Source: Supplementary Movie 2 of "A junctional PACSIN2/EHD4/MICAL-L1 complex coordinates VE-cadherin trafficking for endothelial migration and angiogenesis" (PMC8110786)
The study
The authors use cultured primary human umbilical vein endothelial cells (HUVECs) and mouse retinas to ask how PACSIN2, an F-BAR protein that senses membrane curvature, acts at VE-cadherin-based adherens junctions during collective migration and blood vessel sprouting. Asymmetric adherens junctions are those formed under pulling force between leader and follower cells.

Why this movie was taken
It follows three junction-related proteins together in living HUVECs. The cells express PACSIN2-GFP and p120-catenin-mCherry; VE-cadherin, the adhesion receptor linking neighbouring cells, is live-labelled with an antibody against its extracellular part. p120-catenin binds the VE-cadherin tail and masks an endocytic motif there. Four panels, left to right, show the same field: PACSIN2, p120-catenin, VE-cadherin (each in grey), and the merge (PACSIN2 greyscale, p120-catenin green, VE-cadherin red). Confocal, 63x oil objective, one frame every 14 s; the printed clock runs from 00:00 to 09:20 min. No scale bar is shown in the first or last frame. No knockdown or drug treatment is stated.

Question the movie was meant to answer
How do the PACSIN2, p120-catenin and VE-cadherin signals at the junctions change over time, and how does the timing of each relate to the others?

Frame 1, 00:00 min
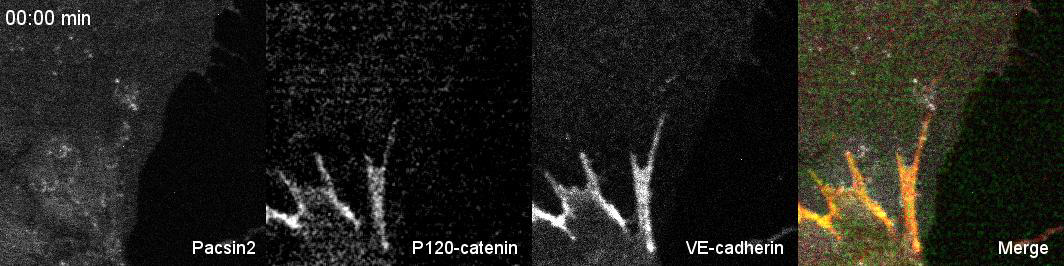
Endothelial cells hold together through VE-cadherin, whose outer domains pair across the cell border while its tail binds catenins linked to actin. p120-catenin covers an endocytic motif on that tail, so its loss would be expected to free the receptor for internalisation. When a leader pulls on a follower, the junction is drawn into fingers with strongly curved membrane, the kind of surface an F-BAR protein such as PACSIN2 can bind. The movie asks whether PACSIN2 arrives before, with or after changes in the other two proteins.

At the start, the border is already drawn into several tapering fingers, which suggests an asymmetric junction under tension, though force is not measured here. The longest finger shares its thick base with a short branch, and a neighbouring finger stands alongside. VE-cadherin and p120 largely overlap on all of them, so most of the receptor here is probably catenin-bound. p120 reaches far along the longest finger's thin end, but relative to VE-cadherin it is about two-thirds as strong there as in the base; one noisy frame leaves that deficit uncertain. PACSIN2 is mostly diffuse in the cytoplasm, with small clusters just beyond that finger's tip and beside the neighbouring tip, rather than along the shafts. Faint VE-cadherin spots also lie ahead of both tips, perhaps pieces left by earlier trimming. The dark area alongside lacks the VE-cadherin background as well as PACSIN2, so it is probably a cell-free gap.

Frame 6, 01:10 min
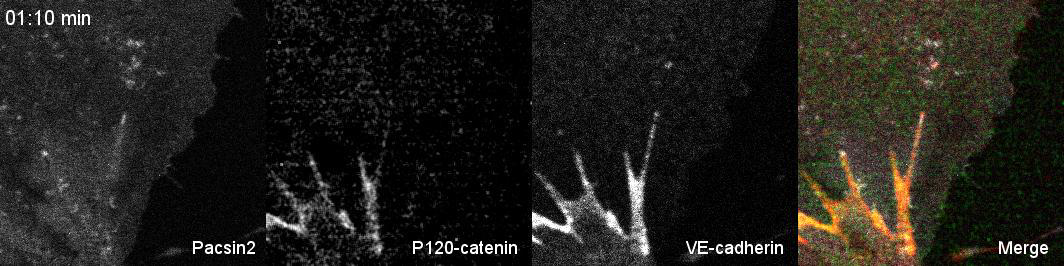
PACSIN2 has now been recruited onto the junction itself. It marks the shaft near the fork with the short branch at 00:28 to 00:42, when an elongated cluster also lies beside the longest finger, then lines the thin distal shaft by 00:56 and persists at 01:10, brightest near the tip. The finger was already there, so PACSIN2 probably responds to its narrow, curved membrane rather than creating it. VE-cadherin stays continuous to the tip. p120 is already low before PACSIN2 lines this stretch: averaged over 00:14 to 00:42, its ratio to VE-cadherin there is about a third of that in the thick base or on the short branch. This fits p120 leaving first on this finger, although frame-to-frame noise is large and the loss itself was not caught cleanly.

Beyond the tip, mobile PACSIN2 clusters accompany a VE-cadherin spot that was present from 00:00 and is clearer by 01:10. Because the antibody marks receptor that was exposed at the surface, this could be an internalised or trailing piece of junction, but its detachment was not seen. Meanwhile the PACSIN2-expressing cell spreads into the dark area with a ragged, probably lamellipodial edge, while the finger tip hardly advances.

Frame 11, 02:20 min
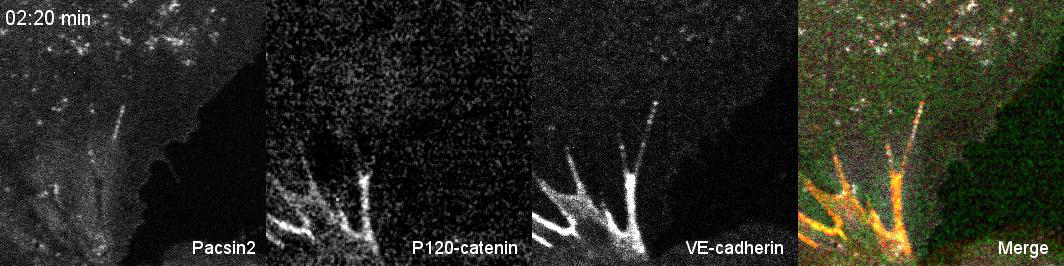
The junction is thinning from thick adhesion into narrow membrane threads, and PACSIN2 stays on the threads. It still lines the distal shaft of the longest finger, and a weaker streak appears at 02:06 on the short branch beside it, whose VE-cadherin has narrowed but still connects to the base. VE-cadherin along the long shaft now looks thinner and beaded, and the thick p120-rich portion ends closer to the base. On the long finger PACSIN2 was present before the beading became clear, consistent with it acting on a junction being remodelled. The short branch differs in its p120, which stayed in proportion to VE-cadherin until PACSIN2 arrived and falls only modestly by 02:20, so a prior p120 loss is not seen there.

Ahead of the tip, PACSIN2 clusters gather by 01:24, form a ring-like patch at 01:38, then scatter, with several VE-cadherin spots among them by 02:06. Such rapid reshaping suggests PACSIN2 on dynamic endocytic membranes, perhaps a macropinosome or tubules, but the spots' origin remains unseen. The cell edge advances beyond the tip yet withdraws beside the finger, consistent with uneven traction.

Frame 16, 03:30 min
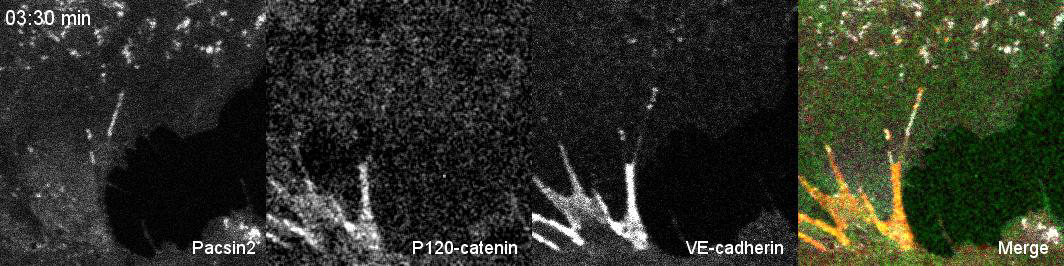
Two thin ends lose their continuous adhesion, and the short branch is the first to be cut. PACSIN2 had lined it from 02:06; its VE-cadherin fades to a gap below the tip at 02:34, just where PACSIN2 is brightest, and by 02:48 to 03:02 a VE-cadherin spot stands free of the base. This is a detachment seen directly, so such spots can come from the junction, and faint p120 signal stays with this one when frames are averaged. A shortened PACSIN2 streak then caps the branch's stump.

On the longest finger, VE-cadherin, beaded at 02:20, has gathered into a few spots near the tip by 03:16 to 03:30, joined to the thick base by only a faint thread. PACSIN2 had lined the distal shaft for about two minutes before this break-up; its line now reaches farther toward the base, filling the stretch that VE-cadherin has left. p120 still ends at the thick base, apart from a weak signal at the tip spots, and the base holds steady. Endocytosis could explain the loss of VE-cadherin from the thread, but so could stretching or clustering of receptor along it; no uptake is resolved.

The PACSIN2-expressing cell pulls back beside the finger's base, leaving thin strands that are probably retraction fibres, while its edge ahead keeps spreading. A second cell at the gap's lower margin gains bright PACSIN2 clusters.

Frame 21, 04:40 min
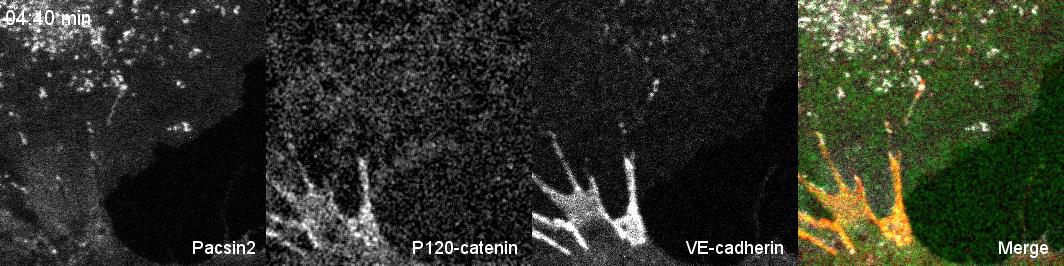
PACSIN2 is now leaving the long finger's distal shaft, after that stretch has lost most of its continuous VE-cadherin. Its line reaches its fullest extent around 03:58 to 04:12, spanning nearly to the thick base, then fades sharply by 04:26, to about a third, and is short and weak by 04:40. Bleaching is unlikely to explain this, since PACSIN2 clusters elsewhere brighten and bright ones gather at the tip. So PACSIN2 outlasts the break-up of the junction, consistent with a transient role on the trailing membrane. VE-cadherin persists in a few tip spots and in the short branch's severed spot, and small spots appear deeper among the PACSIN2 clusters. The deeper ones may be internalised receptor, though none was followed from a finger. The base keeps both p120 and VE-cadherin, and between it and the neighbouring finger a new short finger rich in both begins to stand out.

The PACSIN2-expressing cell reverses its earlier withdrawal, refilling the gap beside the finger with a broad, smoother edge that is probably lamellipodial. The second cell withdraws, leaving a thin strand, probably a retraction fibre.

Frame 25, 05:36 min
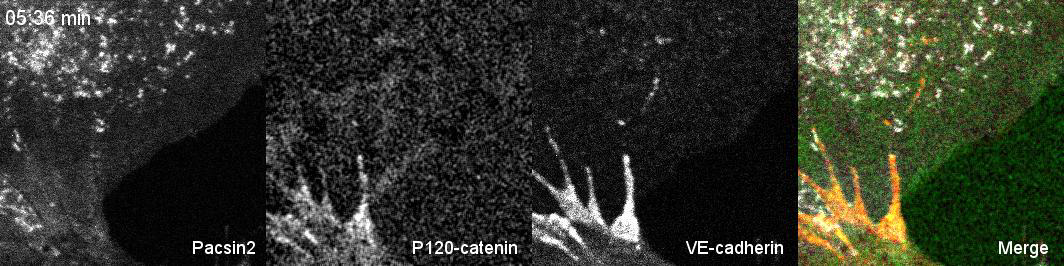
PACSIN2 comes off the long finger's distal membrane before the last VE-cadherin there is cleared. A short PACSIN2 rod brightens again at 04:54, then nearly disappears by 05:08 and stays faint, while a thin, beaded VE-cadherin remnant remains along the same stretch at 05:36. Nearby PACSIN2 clusters stay bright, so this is probably local release. PACSIN2 therefore outlasts the continuous junction but not all of its receptor. Averaged over the interval, the remnant carries weak p120, and the short branch's severed spot carries it more clearly, so these pieces are not simply p120-free receptor.

PACSIN2 activity shifts to other sites. A compact cluster lies beside the severed spot by 05:22, possibly an endocytic membrane meeting it, although no uptake is seen. PACSIN2 stays on the neighbouring finger's tip, where VE-cadherin is now more beaded, and new clusters appear among the finger bases at 05:36. The new middle finger lengthens while the border between it and the long finger shifts away from the tips, as expected if the neighbouring cell is pulling back, and no PACSIN2 line marks it. The thick base keeps p120 and VE-cadherin.

The spreading edge retracts slightly, then smooths; the second cell's thin strand largely disappears.

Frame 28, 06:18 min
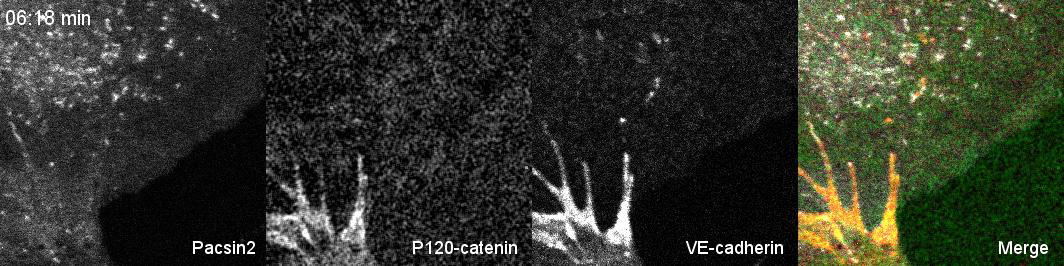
The neighbouring finger is now entering the sequence seen on the longest finger and its short branch: PACSIN2 lines its thin end as VE-cadherin there fails. Clusters at its tip give way to a short rod by 05:50, which extends toward the base as a line through 06:04 and 06:18. VE-cadherin there is thin and beaded but joined at 06:04; by 06:18 it is dipping to a weak link partway along, and PACSIN2 is brightest at that very place. p120 is fainter than in the thick part only as far as VE-cadherin is, so the membrane is narrow but not measurably p120-poor before PACSIN2 lines it. This third case supports an ordered process for PACSIN2 and VE-cadherin, perhaps driven by curvature, but it does not show p120 leaving first.

On the long finger's remnant, PACSIN2 returns briefly as compact clusters: a rod beside it at 05:50, then a spot overlapping it by 06:04. The remnant becomes more compact, though uptake is not resolved. The cluster beside the short branch's severed spot fades while the spot stays, so that encounter did not clear it. Clusters among the finger bases also vanish by 05:50, leaving p120 and VE-cadherin intact.

The border keeps receding between the fingers, and the middle finger keeps lengthening with it. The spreading edge of the PACSIN2-expressing cell advances farther from the fingers and straightens.

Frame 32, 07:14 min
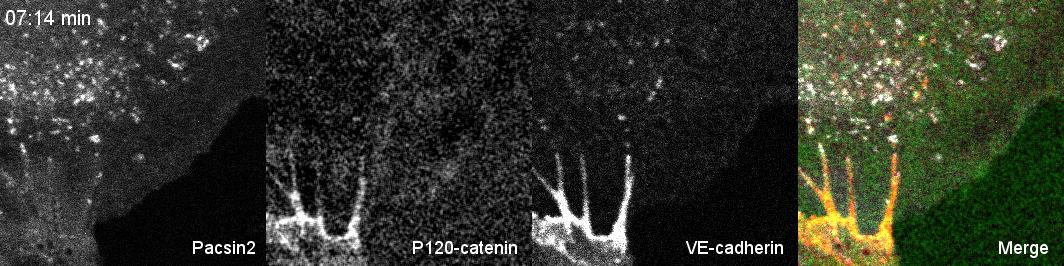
The neighbouring finger now breaks, completing the step that was only anticipated at 06:18. The weak link in its VE-cadherin becomes an open gap at 06:32, at the place where PACSIN2 had just peaked, and by 06:46 a small tip fragment is clearly separated from the shaft. The fragment stays where the tip had been while the shaft's VE-cadherin end keeps receding toward the base, so the junction was probably severed by membrane cutting or snapping under tension rather than withdrawn whole. PACSIN2 weakens at the gap, and by 07:14 it is bright both on the fragment and as a rod on the stretch VE-cadherin has just left at the shaft end. p120 remains on the surviving shaft and is only weak on the fragment. Together with the short branch, this is a second detachment seen directly, which supports a junctional origin for the loose VE-cadherin spots, though uptake remains unproven.

A bright PACSIN2 cluster also appears just beyond the long finger's thick base at 07:14, leaving that base intact. The long finger's remnant persists as separate spots. The middle finger has about doubled in length since 04:26, as its tip and the receding border draw apart. The margin of the PACSIN2-expressing cell turns ragged, advancing beside the bases while withdrawing slightly farther ahead.

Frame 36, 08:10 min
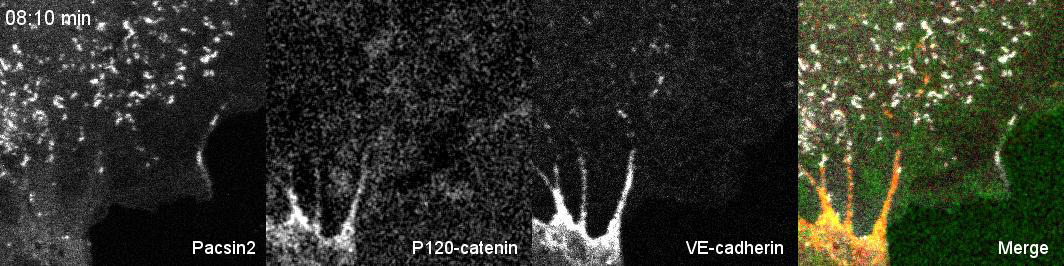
The PACSIN2-expressing cell now assembles PACSIN2 on membranes well away from the fingers. From 07:42 to 08:10 its clusters become larger, brighter and more elongated or ring-like, and extend nearer the free margin. This suggests growing endocytic tubules or vesicles, perhaps favoured by falling membrane tension, though a focus shift could contribute. VE-cadherin spots do not multiply with them in this interval, so most of this burst is probably not receptor uptake.

As the margin folds into a notch, PACSIN2 appears there as a cluster at 07:42, then a lengthening line along the inward-curved edge by 08:10. No VE-cadherin or clear p120 accompanies it, so curved or retracting membrane may be sufficient for recruitment without a junction. Beside the finger bases, the edge keeps spreading.

The severed neighbouring finger goes on being trimmed from its cut end. Its VE-cadherin shaft loses about a third of its length, while PACSIN2 follows the receding end, first as a rod and then as a compact, bright cluster capping it from 07:56. PACSIN2 also reaches the middle finger's beaded tip at 07:56. The cluster beyond the long finger's base becomes a rod at 07:28, then disperses without breaking the base. The detached VE-cadherin remnants largely persist, and the short branch's spot keeps its p120.

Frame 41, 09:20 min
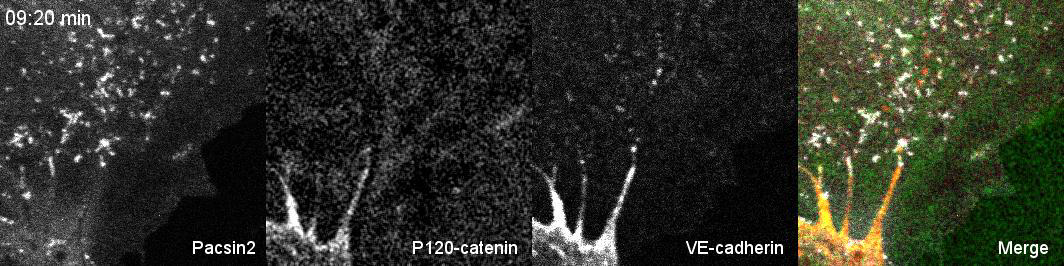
PACSIN2 returns to the finger tips as the cell refills the notch in its margin. The line along the notch becomes a ring-like group at 08:24, joined briefly by a faint VE-cadherin streak that may only be folded membrane, and weaker signal remains by 08:38. The edge then spreads past it, leaving a streak inside the cell. PACSIN2 is thus probably released as that curved or retracting edge relaxes or is taken in.

Mobile PACSIN2 clusters gather in front of the fingers and touch the long and middle tips from 08:38. By 09:20 a rod lies on the middle finger's tip and a branched cluster on the long finger's tip. There VE-cadherin pinches: a bright end bead is joined to the shaft only by signal about a quarter as strong, and PACSIN2 is concentrated on this neck. This looks like the start of another cut, but no detachment is seen before the movie ends. The surviving shafts keep p120 and VE-cadherin. The neighbouring finger's fragment dims from view, whereas the long finger's remnant and the short branch's spot last to the end, so severing is not quickly followed by clearance.

Across the movie, PACSIN2 repeatedly joins narrow membrane before VE-cadherin breaks up, is brightest where the gap opens on two thin ends, then leaves. p120 is disproportionately low beforehand only on the long finger.

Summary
Endothelial cells stay joined while pulling on each other by drawing their VE-cadherin junctions into fingers, whose thick bases hold while thin ends are remodelled. At 00:00, VE-cadherin and p120 largely overlap on the fingers, and PACSIN2 is mostly diffuse. PACSIN2 lines the long finger's thin end by 00:56. VE-cadherin there becomes beaded by about 02:20 and gathers into spots by 03:30, with PACSIN2 filling the stretch it leaves. Its short branch gains PACSIN2 at 02:06 and is severed between 02:34 and 03:02. The long PACSIN2 line peaks around 04:00, fades sharply by 04:26 and, after a brief return, is nearly gone by 05:08, leaving a VE-cadherin remnant. A neighbouring finger gains a PACSIN2 line by 06:04, is severed between 06:18 and 06:46, and then loses VE-cadherin steadily from its cut end. Meanwhile the border recedes from the tips and a new middle finger about doubles in length (04:26 to 07:14), so fingers are drawn out as others are trimmed. The PACSIN2-expressing cell alternately spreads and withdraws, and fills with mobile clusters that are probably endocytic. By 09:20 PACSIN2 sits on a pinching neck in the long finger. Probably, PACSIN2 recognises curved membrane at the trailing ends as adhesion is trimmed locally; earlier work in HUVECs found it at trailing ends and needing an intact F-BAR domain (PMC4947187). Tension and curvature were not measured here.

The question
The movie answers partly. The PACSIN2-VE-cadherin order is fairly clear on three thin ends: PACSIN2 joins while VE-cadherin still connects (00:56; 02:06; 06:04), VE-cadherin then beads or breaks (02:20 to 03:30; 02:34 to 03:02; 06:18 to 06:46), and on the long finger PACSIN2 leaves afterwards (04:26 to 05:08). On the short branch and the neighbouring finger, PACSIN2 is brightest where the gap opens. All three are in one field. p120 differs between them. On the long finger its ratio to VE-cadherin is already about a third of the base's at 00:14 to 00:42, before PACSIN2 lines that stretch, which fits the authors' description that p120 dissociation precedes PACSIN2 recruitment. On the short branch and the neighbouring finger p120 stays in proportion to VE-cadherin until PACSIN2 arrives. The p120 signal is noisy and its display brightens during the movie, so only ratios within a frame are comparable. The movie does not show whether PACSIN2 drives or restrains receptor internalisation; elsewhere, PACSIN2 knockdown increased VE-cadherin internalisation, and uptake in some cases followed PACSIN2's departure (PMC4947187).

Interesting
First, the severed pieces stay near where the tips were. The short branch's spot lasts more than six minutes and keeps p120, so a piece of intact junction complex may be cut off whole rather than receptor alone being freed. The breaks and the persistence are clear; the mechanism is not. Endothelial cells can take up VE-cadherin with junctional components from a neighbour (PMC3946293). Test: label the two cells differently, add actin and dynamin markers, quench surface antibody, and cut fingers with a laser.

Second, PACSIN2 forms a line on an inward-curved free margin without detectable VE-cadherin (07:42 to 08:10), then leaves as the cell refills the notch. Curvature or retraction may suffice for recruitment. Confidence is moderate, from one event. Test: impose curved edges with micropatterns and compare wild-type with curvature-blind F-BAR mutants.

Third, PACSIN2 changes from mostly diffuse to abundant, partly ring-like or elongated clusters across the cell (00:00 versus 05:36 and later). VE-cadherin spots also become more numerous, roughly from 7 to 20 to 30, but most clusters lie away from them. This could be macropinosomes or tubules formed as membrane tension falls, only some carrying receptor. Confidence is low to moderate; focus drift or light stress could contribute. Test: z-stacks with dextran uptake, a tension probe and reduced illumination.

